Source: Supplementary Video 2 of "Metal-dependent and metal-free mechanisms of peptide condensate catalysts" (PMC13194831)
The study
The authors design short synthetic peptides, some carrying histidine, that form micrometre-sized droplets (condensates) in buffer when oppositely charged peptides are mixed. They study the droplets' physical properties and their ability to speed up ester hydrolysis, with and without zinc ions. There are no cells.

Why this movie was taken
It is one of a set comparing droplets made at different zinc concentrations. Here the positively charged peptide R2H and the negatively charged peptide E2H (0.5 mM each) are mixed with 0.33 mM ZnCl2 in 10 mM Tris buffer, pH 7.5, with 2.8% acetonitrile, in a Pluronic-coated glass-bottom well, and left about 30 min before imaging. Time-lapse on a laser scanning confocal microscope, 40x objective; single greyscale panel that looks like transmitted light, with no fluorescent marker stated for this movie. Round outlined objects are the droplets. The red arrows were added by the authors; their meaning is not stated. Scale bar 5 µm. 19 frames; the real frame interval is not given.

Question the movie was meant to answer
How do the droplets behave over time, including when they come near one another?

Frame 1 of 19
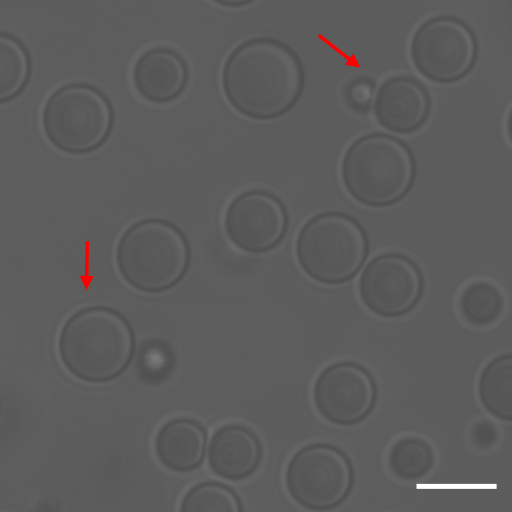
The system is a cell-free peptide coacervate: positively charged R2H and negatively charged E2H attract one another, release counterions and water, and separate into peptide-rich droplets within a peptide-poor buffer. Zinc probably adds reversible crosslinks by coordinating histidine side chains, and perhaps the acidic residues of E2H, so the zinc level could tune how tightly the network holds together and how fast it flows. The experiment asks whether these droplets still behave as liquids. When two liquid droplets touch, the film of buffer between them must drain and break; interfacial tension then pulls the pair into one sphere, while viscosity slows that relaxation. A gelled network would instead leave droplets stuck together or only partly fused.

About 30 min after mixing, the condensates are already mature and well rounded, mostly about 3 to 5 µm across, with smooth outlines that show interfacial tension has set their shape. Several sit side by side or nearly touching, yet each keeps its own boundary, so contact has not yet led to fusion; whether a buffer film still separates them cannot be resolved. Next to each of two arrowed droplets lies a smaller, blurred body with a bright centre, probably a droplet suspended above the focal plane and a candidate for coalescence.

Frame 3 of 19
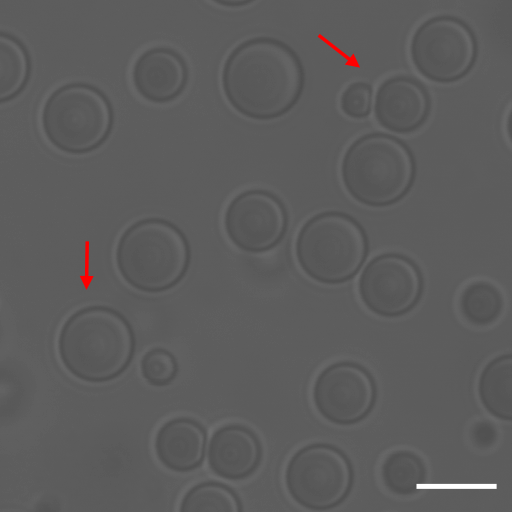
Small droplets are still arriving among the larger ones, and so far they meet without merging. Both blurred bodies beside the arrowed droplets have sharpened into outlined droplets about 2 µm across, confirming that they were out of focus; most likely they sank toward the glass, since a peptide-rich phase is usually denser than buffer. The lower one came very close to its large neighbour, then drifted off, leaving a clear gap. That reversal shows the two had not joined and suggests thermal motion without strong attraction. The upper one stays beside its partner with its facing side looking flattened, but overlapping diffraction fringes could mimic that, so contact is not proven.

Another small droplet near the lower edge shifted by about 1 µm, while one of similar size and the large droplets stayed put. Size alone cannot explain that difference, so the still ones are probably weakly held on the coated glass. The crowded neighbours remain separate, which neither shows nor rules out liquid behaviour.

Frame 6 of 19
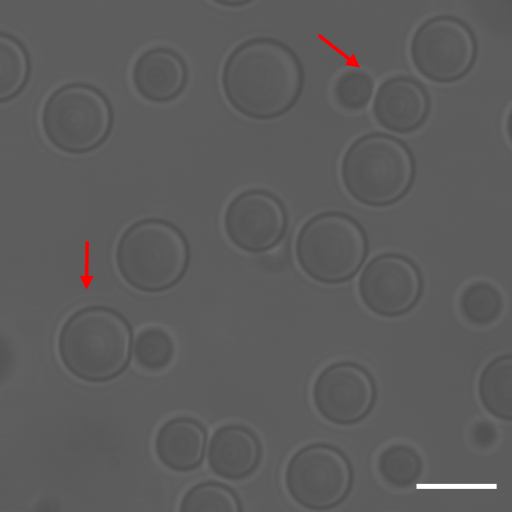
The two small droplets are still diffusing around their larger neighbours without coalescing. The lower one came back across the gap, approached from below and then moved up along the large droplet's side, where it now sits almost touching. The upper one slid around its neighbour while staying close. Both keep whole outlines and similar sizes, with no neck, so no peptide-rich bridge has formed. Such mobility argues against firm sticking; a thin buffer film probably still separates each pair, perhaps stabilised by surface charge.

The flattening on the upper small droplet has largely gone, while the lower large droplet now looks flattened toward its new neighbour. This favours overlapping fringes over lasting deformation. Both small droplets have also darkened, like other small ones in the field, which fits their midplanes dropping below focus as they settle toward the glass.

The small droplet near the lower edge shifted about 0.5 µm, so thermal motion continues, while the large ones remain in place.

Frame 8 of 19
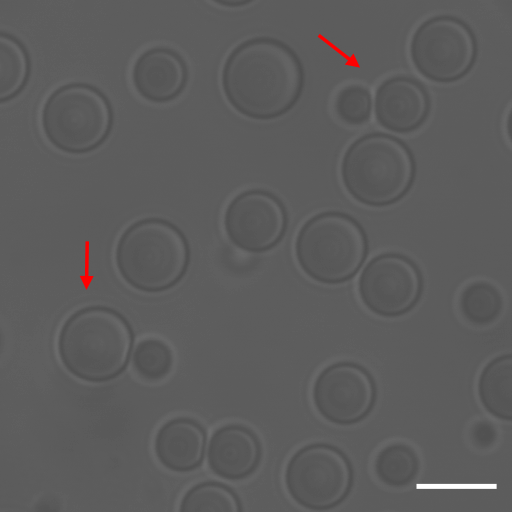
The small droplets are still sliding around their larger partners rather than fusing with them, so bringing the surfaces close has not been enough to break the barrier between them. The lower one moved about 0.7 µm down its neighbour's flank, and the upper one moved about 0.9 µm along its own partner; both kept their size and a complete outline. That sideways freedom suggests a lubricating buffer film, or at most weak, reversible contact, rather than a crosslinked bridge.

The flattened part of the lower large droplet shifts with its visitor, and the upper small droplet again looks flattened where it faces its partner. Overlapping fringes remain the simplest explanation, though slight, reversible deformation is possible.

A blurred body below the central droplet, probably a single one, shifted by over 2 µm. It is out of focus and probably suspended in buffer, where wall drag is weaker. The large droplets and the crowded pairs stay in place, still separate.

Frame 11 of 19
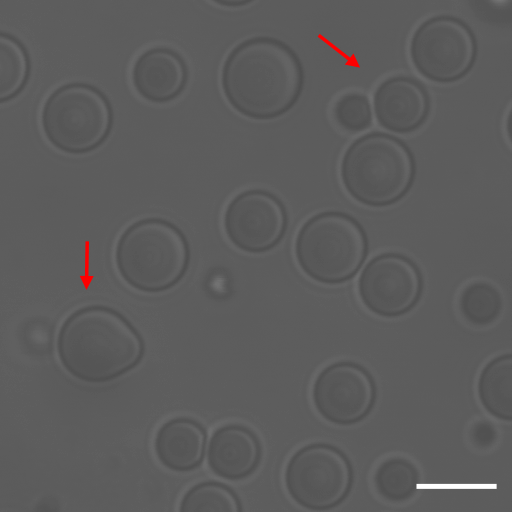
The lower arrowed pair has coalesced, the first clear evidence here that these zinc-containing condensates flow as liquids. The small droplet first pressed in until its outline overlapped its neighbour's, with a boundary still visible; the buffer film then broke and a broad peptide-rich neck joined them. By the current frame the notches beside the neck have filled in, leaving one egg-shaped droplet about 5.3 by 4.7 µm.

The smaller, more curved droplet had the higher internal pressure, so its contents probably drained into the larger one, whose far side barely moved. Rounding is unfinished, so viscosity is slowing it enough to be followed across frames, though without the frame interval no rate can be given. The small droplet hovered nearby for several frames, but once it pressed in, the neck was open by the next frame. The wait was therefore probably in reaching truly close contact, through diffusion and perhaps repulsion or drainage of the buffer between them; rupture of the last film was quick on this time scale.

The upper small droplet slid about 0.5 µm into the crook between two large droplets yet remains separate, so proximity does not guarantee fusion.

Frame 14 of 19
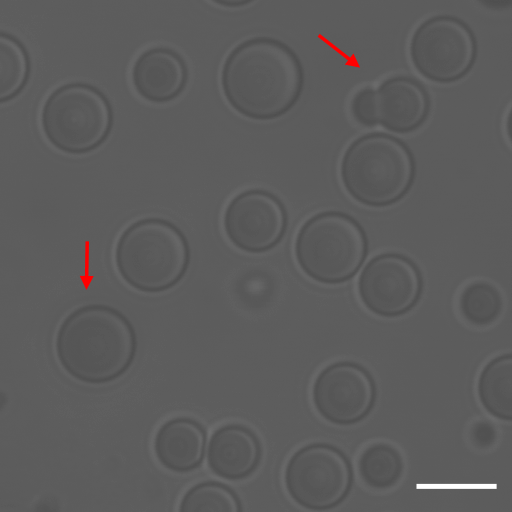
The lower arrowed pair has finished coalescing: interfacial tension has pulled the egg-shaped droplet into a sphere about 4.9 µm across. Its protruding nose retracted about 0.5 µm while the far side barely moved, with most of the rounding done within the first two frames and no seam or bulge left. Complete relaxation shows that any zinc crosslinks in this condensate rearrange within a few frames rather than locking its shape.

The upper pair has most likely just begun to coalesce. The small droplet wandered up, then down into the crook against the lower large droplet, before moving about 1 µm into its arrowed partner. The dark rims that faced each other one frame earlier are gone: the two outlines now run into one another at a pair of notches, around a broad waist about 2 µm wide crossed only by a faint, blurred band. That matches the lower pair just after its neck opened, when the same faint band lay across the waist. A droplet slipping partly beneath its partner should instead leave its rim crossing the partner's.

The small droplet near the lower edge diffused about 1.3 µm toward a large neighbour but remains separate. The crowded pairs are unchanged.

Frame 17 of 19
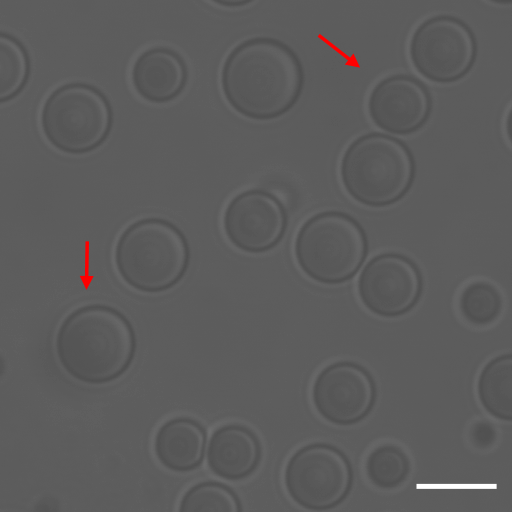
The upper arrowed pair has now merged into one body too, so liquid-like fusion is reproducible in these zinc-containing condensates. The faint band across the waist disappeared and the notches filled within one frame, leaving a teardrop; interfacial tension then drew its nose in, and by the current frame the droplet is nearly round, still about 5% longer than wide. Its diameter, about 3.7 µm, is close to that expected if droplets of roughly 3.4 and 2.4 µm pooled their volumes, which confirms that the small one joined rather than slipping beneath. As in the lower pair, a small droplet hovered beside its partner for many frames, then joined and relaxed within a few once it moved in. Flow is therefore not what limits growth here; close approach, buffer drainage or film rupture could, and the frames cannot tell them apart.

The new droplet remains separate from the large neighbours on either side of it. The suspended body apparently crossed the central droplet in projection and reappeared beside it, leaving its size unchanged, so it probably passed above. The small droplet near the lower edge retreated about 0.4 µm from its neighbour, showing that approach is still reversible until the film breaks.

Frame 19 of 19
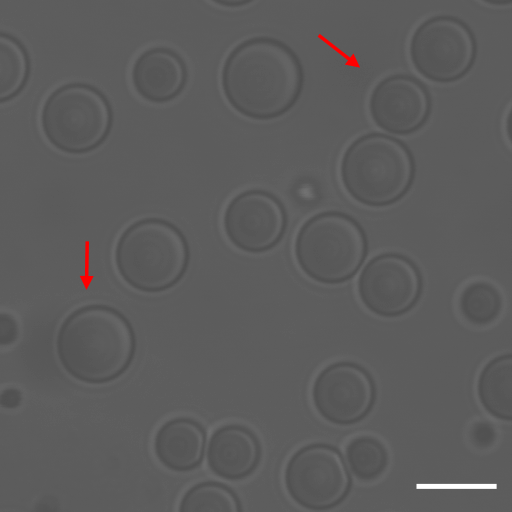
The lower fused droplet holds its round shape and size, and the upper one has finished rounding, its remaining elongation falling from about 5% to under 2%, so relaxation is complete in both. A third potential coalescence is only at the approach stage. The small droplet near the lower edge diffused about 1.4 µm back toward its large neighbour over two frames and now sits against it. Both droplets keep their outlines and no neck has formed, so the buffer film has probably not ruptured. The large droplet looked flattened on its facing side as soon as the visitor arrived, as in the earlier approaches, which again favours overlapping fringes over lasting deformation.

The suspended body moved clear of the central droplet with its bright centre intact, supporting passage above it rather than fusion. Two small, dark droplets appeared at the edge near the lower fused droplet, probably low in the well; the smaller then drifted back toward the edge, so possible partners come and go. The crowded pairs ended the movie unfused and, like the other large droplets, stayed in place to within 0.1 µm throughout, so they are probably held to the coated glass. These condensates flow once joined, but neighbours that cannot move together may never press hard enough to join.

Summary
Oppositely charged R2H and E2H peptides separate into peptide-rich droplets in buffer. Zinc probably adds reversible crosslinks through histidine, although this movie cannot show that. Interfacial tension keeps the droplets round. A few small droplets wander by thermal motion, while the large ones, and some small ones, stay in place to within about 0.1 µm.

Times are frame numbers only, because the interval is unknown. In frames 1–8, two small droplets settled into focus and slid around larger partners without joining; one moved away and returned. The lower small droplet pressed in at frame 9, a neck was open at frame 10, and the pair was egg-shaped at frame 11 and round by frame 14. The upper pair had most likely opened its neck at frame 14, was a teardrop at frame 15, nearly round at frame 17 and round by frame 19, when a third small droplet rested against a large neighbour, unfused. In both fusions the small droplet hovered longer than the pair took to merge and round up, but close pressing was brief, so the wait may lie in close approach as much as in breaking the last film.

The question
The movie answers this partly. It shows clearly that these droplets can coalesce and relax as liquids: the lower pair is separate in frame 8, joined in frame 10 and round in frame 14, and the upper pair is separate in frame 13, joined by frame 15 at the latest and round by frame 19. The final diameters, about 4.9 and 3.7 µm, fit pooled volumes.

Nearness alone does not ensure fusion, since several close pairs stay separate from frame 1 to frame 19, though their true contact is unproven. Without the frame interval, no fusion rate or viscosity follows. With one zinc concentration and only two fusions, this movie alone cannot judge zinc's effect. In the companion movies a bulging pair rounded within one frame at 0.20 mM zinc and over more than ten frames at 0.67 mM, against about four here; that would fit zinc slowing the flow, but only if the frame intervals match and after allowing for droplet size.

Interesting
1. Droplets linger side by side before fusing, yet join within about one frame of pressing in. Surface charge or slow drainage may hold them apart, or chance encounters may simply be rare. The delay is clear, its cause a guess. Measuring zeta potential, and contact-to-fusion times in optical tweezers across salt and zinc levels, would test it.

2. The mobile small droplet near the lower edge takes steps of about 0.6 µm per frame, whereas large neighbours and a similar-sized small droplet move by only a few hundredths of a micrometre, and both fusions paired a mobile droplet with a nearly stationary one. A twofold size difference should change thermal steps by only about 1.5 times, so the still ones are probably held by the coated glass and crowded pairs may never press together. The mobility difference is clear, but two fusions are too few to link it to joining. Tracking droplets by size on different coatings, with confocal z-stacks, would test it.

3. Facing sides look flattened when droplets approach, and one large droplet regained its curve when its visitor moved. Overlapping diffraction fringes are most likely; soft, reversible deformation is possible. I have low confidence in real deformation. Fluorescent peptide with high-resolution z-stacks, or interference reflection microscopy on a droplet pressed against glass, could separate these.

